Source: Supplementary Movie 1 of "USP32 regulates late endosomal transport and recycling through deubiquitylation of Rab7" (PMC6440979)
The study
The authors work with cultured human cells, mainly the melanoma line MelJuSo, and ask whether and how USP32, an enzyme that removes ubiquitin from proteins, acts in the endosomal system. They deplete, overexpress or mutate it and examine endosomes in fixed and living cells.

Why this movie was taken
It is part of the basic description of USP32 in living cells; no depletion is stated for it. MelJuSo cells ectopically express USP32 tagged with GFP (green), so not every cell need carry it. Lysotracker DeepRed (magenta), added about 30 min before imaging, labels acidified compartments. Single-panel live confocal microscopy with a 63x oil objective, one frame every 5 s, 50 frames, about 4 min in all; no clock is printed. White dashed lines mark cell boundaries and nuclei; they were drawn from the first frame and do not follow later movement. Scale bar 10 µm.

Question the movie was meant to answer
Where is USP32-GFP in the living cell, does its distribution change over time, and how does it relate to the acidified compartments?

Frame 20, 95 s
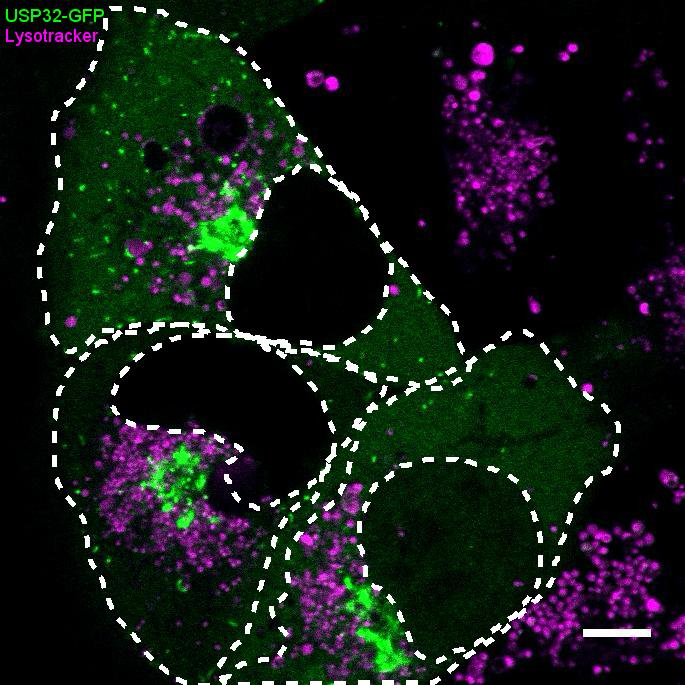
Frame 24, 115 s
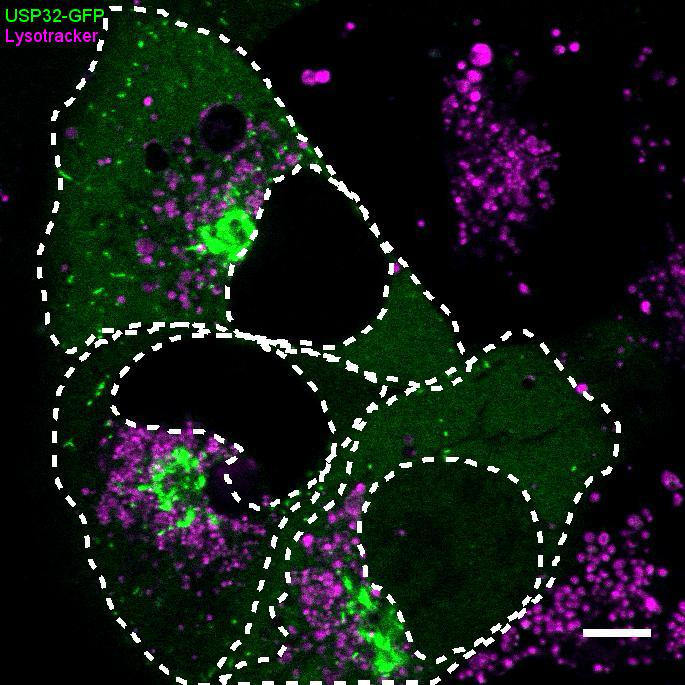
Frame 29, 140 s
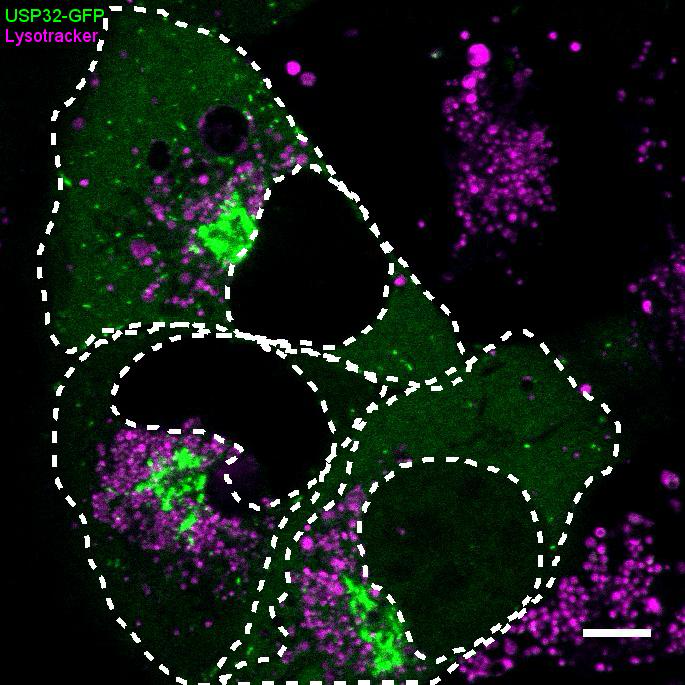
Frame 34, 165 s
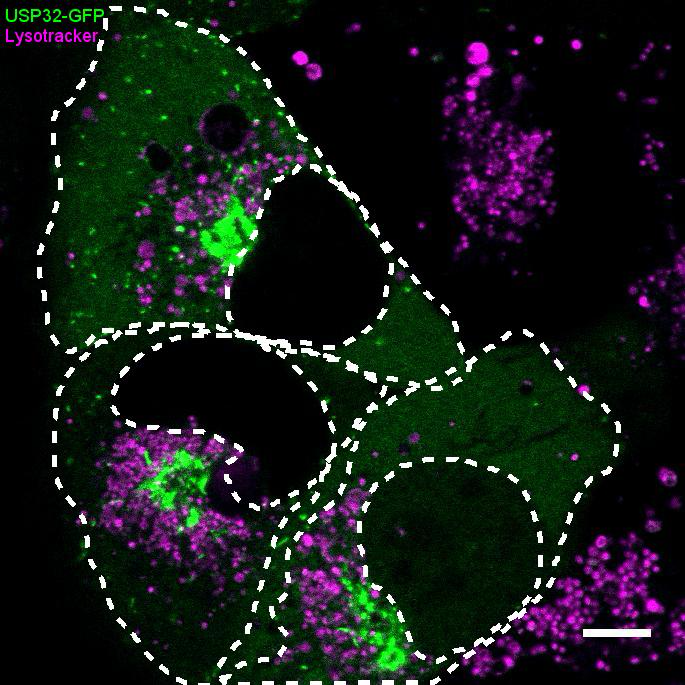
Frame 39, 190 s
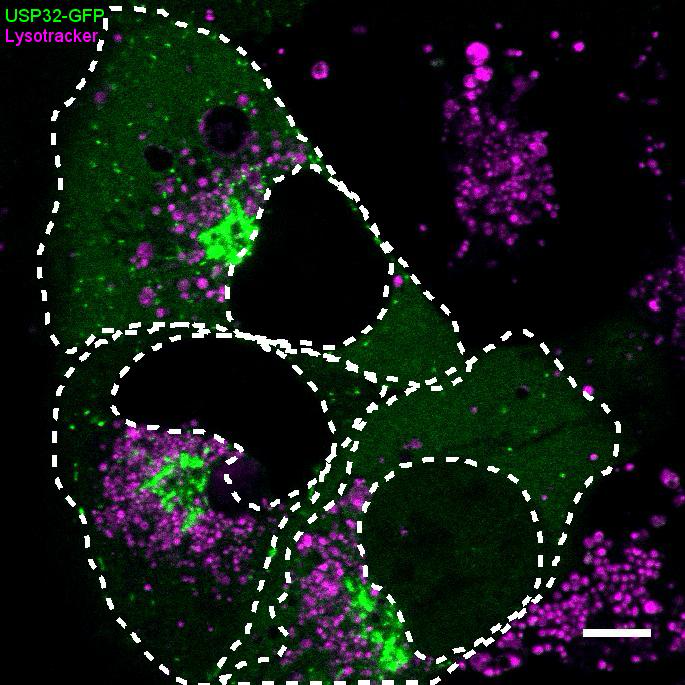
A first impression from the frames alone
USP32 returns repeatedly to the edge of one acidic compartment without coating it. Seen: USP32 lies at this compartment's edge at 90-110 s (spot, then crescent or arc), 145 s, 205-230 s and 245 s, and is lost between visits. Most other overlaps last one frame. Established: USP32 is a deubiquitylase, and late endosomes carry ubiquitylated regulators. Inference: this compartment may hold substrate, a retrieval domain or a carrier contact site that USP32 elements visit without lasting recruitment. A large target on a busy transport route could also collect chance encounters, and it is the only such compartment here.

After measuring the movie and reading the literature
USP32 touches one acidic compartment at chance frequency
Spots of the enzyme USP32 touch the edge of one large acidic compartment in 20 of 49 frames, which is exactly what randomly placed outlines in the same cell collect; only one roughly 25-second arc stands out, and the paper already describes brief USP32 contacts with acidic organelles.

First, what counts against the finding and what could not be tested. In 49 usable frames of one compartment in one cell, USP32 touches the edge in 20; the same outlines moved to 395 other cytoplasmic positions have a median of 20. No z-stack, endosomal marker or catalytic mutant is available, and the only other USP32-GFP movie is a zoom without this compartment. So neither preference nor mechanism is shown.

The contacts themselves are real. At 90-115 s a spot becomes a crescent, then an arc covering up to 170 degrees of the rim, then a cap. Others occur at 145 and 200-205 s. The interior stays dark in green, so USP32 does not coat the compartment. The listed pattern needs correcting: bright contacts also occur at 15, 35, 75-80, 125 and 240 s; the 205-230 s visit is broken and mostly weak, partly on attached small vesicles. The last frame follows a break in the recording: cell content jumps as much as over some 45 frames and cytoplasmic green drops from 37 to 22, so its contact cannot be timed.

Per 100 px perimeter the compartment collects 0.92 contacts, against 1.09 for 761 smaller acidic object-frames in that cell. A dark non-acidic vacuole nearby has USP32 at its edge in 43 of 49 frames, though in a more crowded area. This meets the first reader's own refutation criterion.

Three measurements point the other way. Against time-shifted outlines, contacts split into more visits (13 versus 9, fraction 0.02); this holds without the arc but weakens at lower and higher thresholds (0.74, 0.17). Summed rim signal is high (0.02), but only because of frames 19-23. And the sustained arc is matched by 1.1-1.5% of placements. Other acidic objects reach 110 degrees or more in 10 of 280 object-frames. The arc was picked after viewing, n = 1; it may be docking, or a tubule bending round an obstacle.

Power is limited: an extra contact in 30% of frames would be detected only half the time. A similar rim measure does find association in USP32-depleted TGN46 cells, 0.19 versus 0.04, n = 26.

The paper already reports USP32 on dynamic peripheral vesicles, transient contacts with acidified organelles (Movie 2 legend), puncta beside endosomes (Fig. 3d), and juxtaposition with Rab7 and VPS35 in fixed cells (Supplementary Fig. 8a). It does not report returns to one compartment, and this movie does not establish them. Score: low.

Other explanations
1. Preferred substrate, retrieval or carrier-contact site here (reader's inference): about 0.08. For: more separate visits than time-shifted outlines at one threshold; one unusually wide sustained arc. Against: contact frames and rate per perimeter not raised; visit excess is threshold dependent; no Rab7, retromer, ubiquitin or catalytic-mutant data in the movie.
2. One true docking or wrapping event at 90-115 s, without preferred return: about 0.25, compatible with the best explanation. For: signal follows the rim in frames 20-22. Against: 1 event, post hoc; a tubule bending around an obstacle looks the same.
3. Out-of-plane overlap: probably contributes to single-frame contacts; cannot be tested, as there is no z-stack. Fits less well for the arc, which spares the interior.
4. Bleed-through: rejected, the magenta body is dark in green.
5. Break before frame 50: accounts only for the unusable '245 s' visit.

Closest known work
Nearest, opened in passages: PMC6440979 (source). Same: transient USP32-acidic organelle contacts, USP32 puncta beside endosomes. Differs: no recurrence claim, no chance test, no described 25-s arc. Left as new: only that single arc, unexplained.
PMC7617826, opened in passages: most ATG9A vesicles touch lysosomes transiently, and a pool sits on microdomains of larger lysosomes, in ARFIP2-knockout cells. Different protein and perturbation.
PMC10485055, opened in passages: USP32 review citing Rab7 and the LAMTOR1 paper (Hertel 2022, not read); no visits described.
PMC7093645, search abstract only: review of endosome-to-TGN traffic.

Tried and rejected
Bleed-through. First vacuole tracking failed from wrong start positions; second used a background lowered by the hole, 45 of 49 frames; repeated with local background, 43 of 49; a second, larger vacuole was lost. Movie 3 rim test gave fewer contacts than shifted positions (0.05 versus 0.16; 0.24 versus 0.46 at a lower threshold), affected by nearby TGN, so not used as a rate. The Movie 1 all-cell sample (0.05 versus 0.04, n = 92) includes cells without visible GFP, so not used. Tests that cannot be run here: z-stacks, Rab7/retromer/TGN markers, catalytically dead USP32, other USP32-GFP cells with such a compartment.

